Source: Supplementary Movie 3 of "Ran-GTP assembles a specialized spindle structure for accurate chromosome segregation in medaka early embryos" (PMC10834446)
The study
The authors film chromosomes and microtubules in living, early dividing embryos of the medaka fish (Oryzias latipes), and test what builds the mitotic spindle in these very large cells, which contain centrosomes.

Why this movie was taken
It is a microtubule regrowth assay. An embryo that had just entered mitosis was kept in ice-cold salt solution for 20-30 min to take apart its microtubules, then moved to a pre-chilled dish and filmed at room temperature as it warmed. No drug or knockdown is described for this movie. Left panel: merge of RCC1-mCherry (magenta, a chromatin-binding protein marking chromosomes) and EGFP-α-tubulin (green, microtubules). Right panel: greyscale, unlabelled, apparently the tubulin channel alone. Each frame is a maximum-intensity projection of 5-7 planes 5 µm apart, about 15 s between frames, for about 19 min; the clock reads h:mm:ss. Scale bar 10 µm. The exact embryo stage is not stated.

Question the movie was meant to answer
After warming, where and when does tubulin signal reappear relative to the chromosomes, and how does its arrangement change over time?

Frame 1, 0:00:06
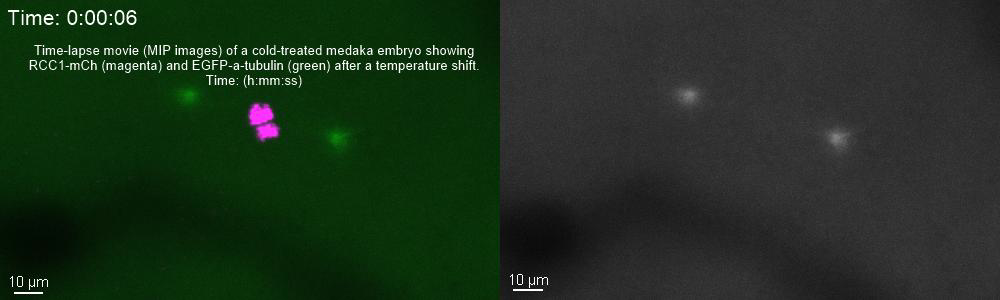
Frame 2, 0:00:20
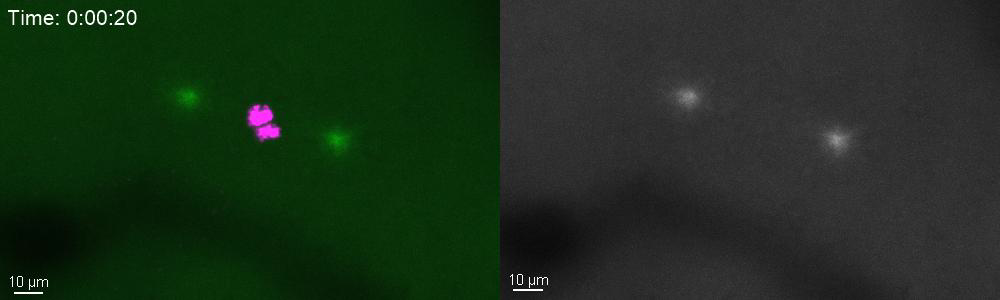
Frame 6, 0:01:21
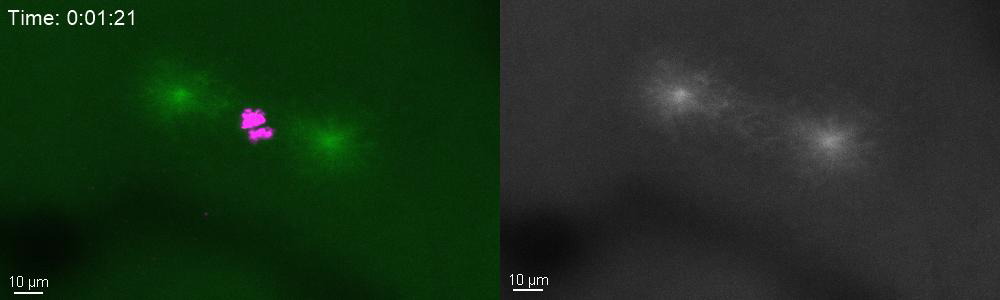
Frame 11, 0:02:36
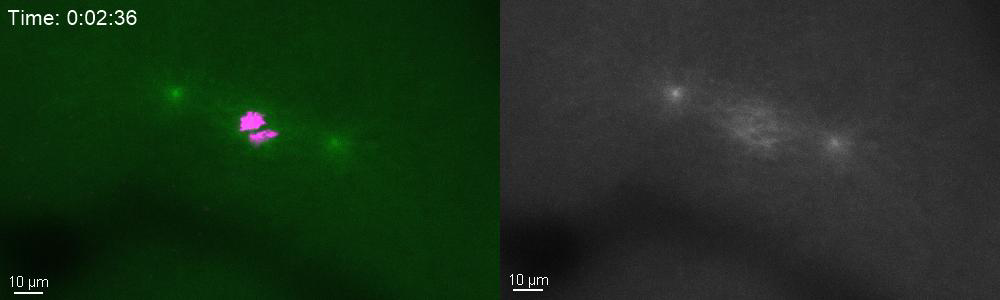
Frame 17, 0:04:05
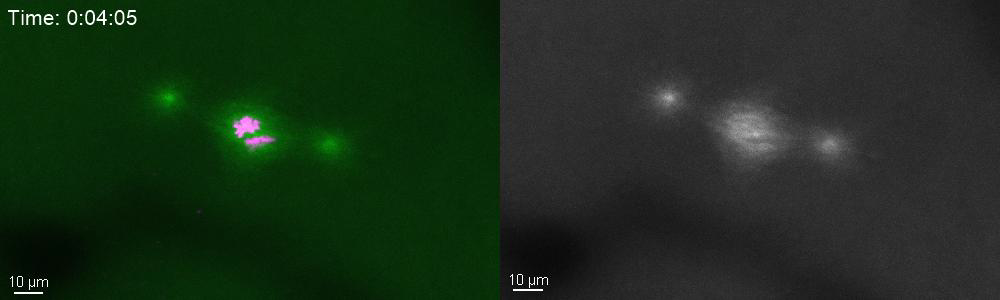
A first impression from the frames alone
First asters empty from the centre outward as a travelling tubulin ring, then the poles stay nearly bare. Seen: after growing for about a minute, each aster dims first at its centre while a faint ring of tubulin moves outward at roughly 20 µm/min, leaving a compact focus. Shrinkage back to the centrosome should empty the outer edge first. Inference: rewarming triggers a synchronised burst of nucleation; the microtubules then detach or lose minus ends, or the centrosome stops nucleating after one round. This exposes how briefly mitotic centrosomes hold or renew microtubules here, which steady-state asters would hide. It coincides with tubulin gain at chromatin, so a shared limiting assembly factor is possible.

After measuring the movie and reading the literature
Rewarmed asters empty outward as a travelling pulse
In one chilled, dividing fish egg that was warmed again, both centrosomes sent out a burst of tubulin signal that moved away at about 20 µm per minute, leaving a small bright dot in a dim zone while the spindle built up around the chromosomes.

What cannot be tested comes first. There is one rewarmed embryo, with two asters, filmed in projection. No movie here carries a minus-end marker or dense stacks, so release of microtubules from the centrosome is a hypothesis.

What is seen: on warming, two small tubulin foci grow asters. These do not shrink back from the edge. In 2 of 2 asters the middle dims first while the brightest band moves outward. Away from the chromosomes the peak travels at 21-23 µm/min, behind a front at 18-20 and ahead of a rear at 30-34 µm/min, and can be followed to about 48 µm on the left and 37 µm on the right. Both cores lose about a third of their brightness by frame 10 while the zone 20 µm away still brightens. Chromosome sharpness is steady, and the peak does not slow as diffusion should.

'Ring' holds for one aster. Across 27 combinations of baseline, background box and radius, the left outer zone exceeds the inner in 27 of 27 at frames 13 and 14. The right does so in 3 and 12 of 27. This matters because a later outer peak alone does not show detachment: rooted fibres also give it if nucleation stops while survivors grow. Only the outer excess speaks against rooted fibres. Radial texture is inconsistent between frames and does not settle whether the outer signal is fibrous.

'Nearly bare' is half right. The focus returns within 15-90 s; its surround stays dark until about frame 38. Chromatin tubulin rises throughout, so competition is possible but untested.

The nearest relative is normal mitotic exit. In Supplementary Movie 1, 3 of 3 asters measured, from one embryo, empty from the centre, one of them weakly. The untreated prometaphase asters of Fig. 4a do not visibly do so. The rewarmed embryo may therefore show, earlier in mitosis and faster, a behaviour these asters have at exit. A brief cell-cycle disturbance is a live rival: frog extract shows centre-out fronts of both assembly and disassembly.

The authors state that centrosomal microtubules 'appeared to expand concentrically' and reached the chromosomes; Fig. 4i jumps from 75 to 150 s. In peer review they placed centrosome nucleation capacity beyond scope. The searches found no print account of the pulse.

Verdict: the pulse is real in this embryo, the ring is shown in one aster, and detachment is plausible but unproven. Fast dense stacks with EB1 and a minus-end marker in several embryos would decide.

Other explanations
1. Nucleation burst that stops, fibres still attached. For: gives centre-first dimming and later outer peaks; fits the right aster. Against: left outer excess. About 18%.

2. Cell-cycle disturbance: brief interphase-like growth on warming, then a centre-out clearing front. For: rear faster than front; frog extract has polymerisation fronts of 32 ± 6 and depolymerisation fronts of 54 ± 13 µm/min; 3 of 3 normal mitotic-exit asters here empty similarly, while untreated prometaphase asters do not. Against: chromosomes stay condensed and go on to align. No Cdk1 readout. About 14%.

3. Diffusion of released tubulin. For: weak ring and texture. Against: peak time is linear in distance (R2 0.99, against 0.93 for r^2), although within single sub-ranges the two fit nearly equally. About 5%.

4. Focus shift. Against: steady chromosome area and sharpness, outward motion at both asters. About 3%.

5. Competition with chromatin. Chromatin tubulin rises from 50.6 (f4) to 80.5 (f10) as cores fall. One embryo, timing only; could explain slow refilling, not an outward pulse. Compatible with the best account; untested.

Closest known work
Nearest opened: PMC7755385 (passages). Xenopus extract, centre-out fronts of polymerisation (32 ± 6 µm/min) and depolymerisation (54 ± 13 µm/min). Same: growth and loss both spread outward. Differs: cell-cycle transitions about 10 min apart, not a rewarmed embryo with condensed chromosomes.

PMC10834446 (source, opened): same movie; concentric expansion noted, emptying not analysed.

PMC5207775 (opened): asters as travelling waves of autocatalytic nucleation; cites detachment and severing as sources of non-centrosomal fibres. Differs: constant-density interior, no emptying pulse.

PMC12979205 (opened): unstable microtubule waves in zebrafish and frog extract; interphase partitioning.

PMC13640693 (opened): medaka and frog cytoplasm flows after mitosis.

Not opened, abstracts only: PMC7759381 (frog aster co-movement), PMC9899277 (ordinary cold regrowth assay).

Left as new: the measured pulse after rewarming in one pre-metaphase embryo, and its likeness to emptying at mitotic exit.

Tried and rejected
- 'Peak lag proves detachment': rejected; attached fibres can give it.
- Ring on both sides: rejected; robust on the left only.
- Radial texture as proof of fibres: inconclusive, and positive on the right at frame 31.
- Focus shift, saturation, duplicate frames: not supported.
- Movies 2, 4 and 5 as controls: no rewarming; Movie 5 has no tubulin label.
- Scale of Movie 1 is uncertain by about 10% (bar 154 px; a check used 170), so its distances are approximate.
- Nine literature searches found no rewarming pulse; only open-access titles and abstracts are indexed.

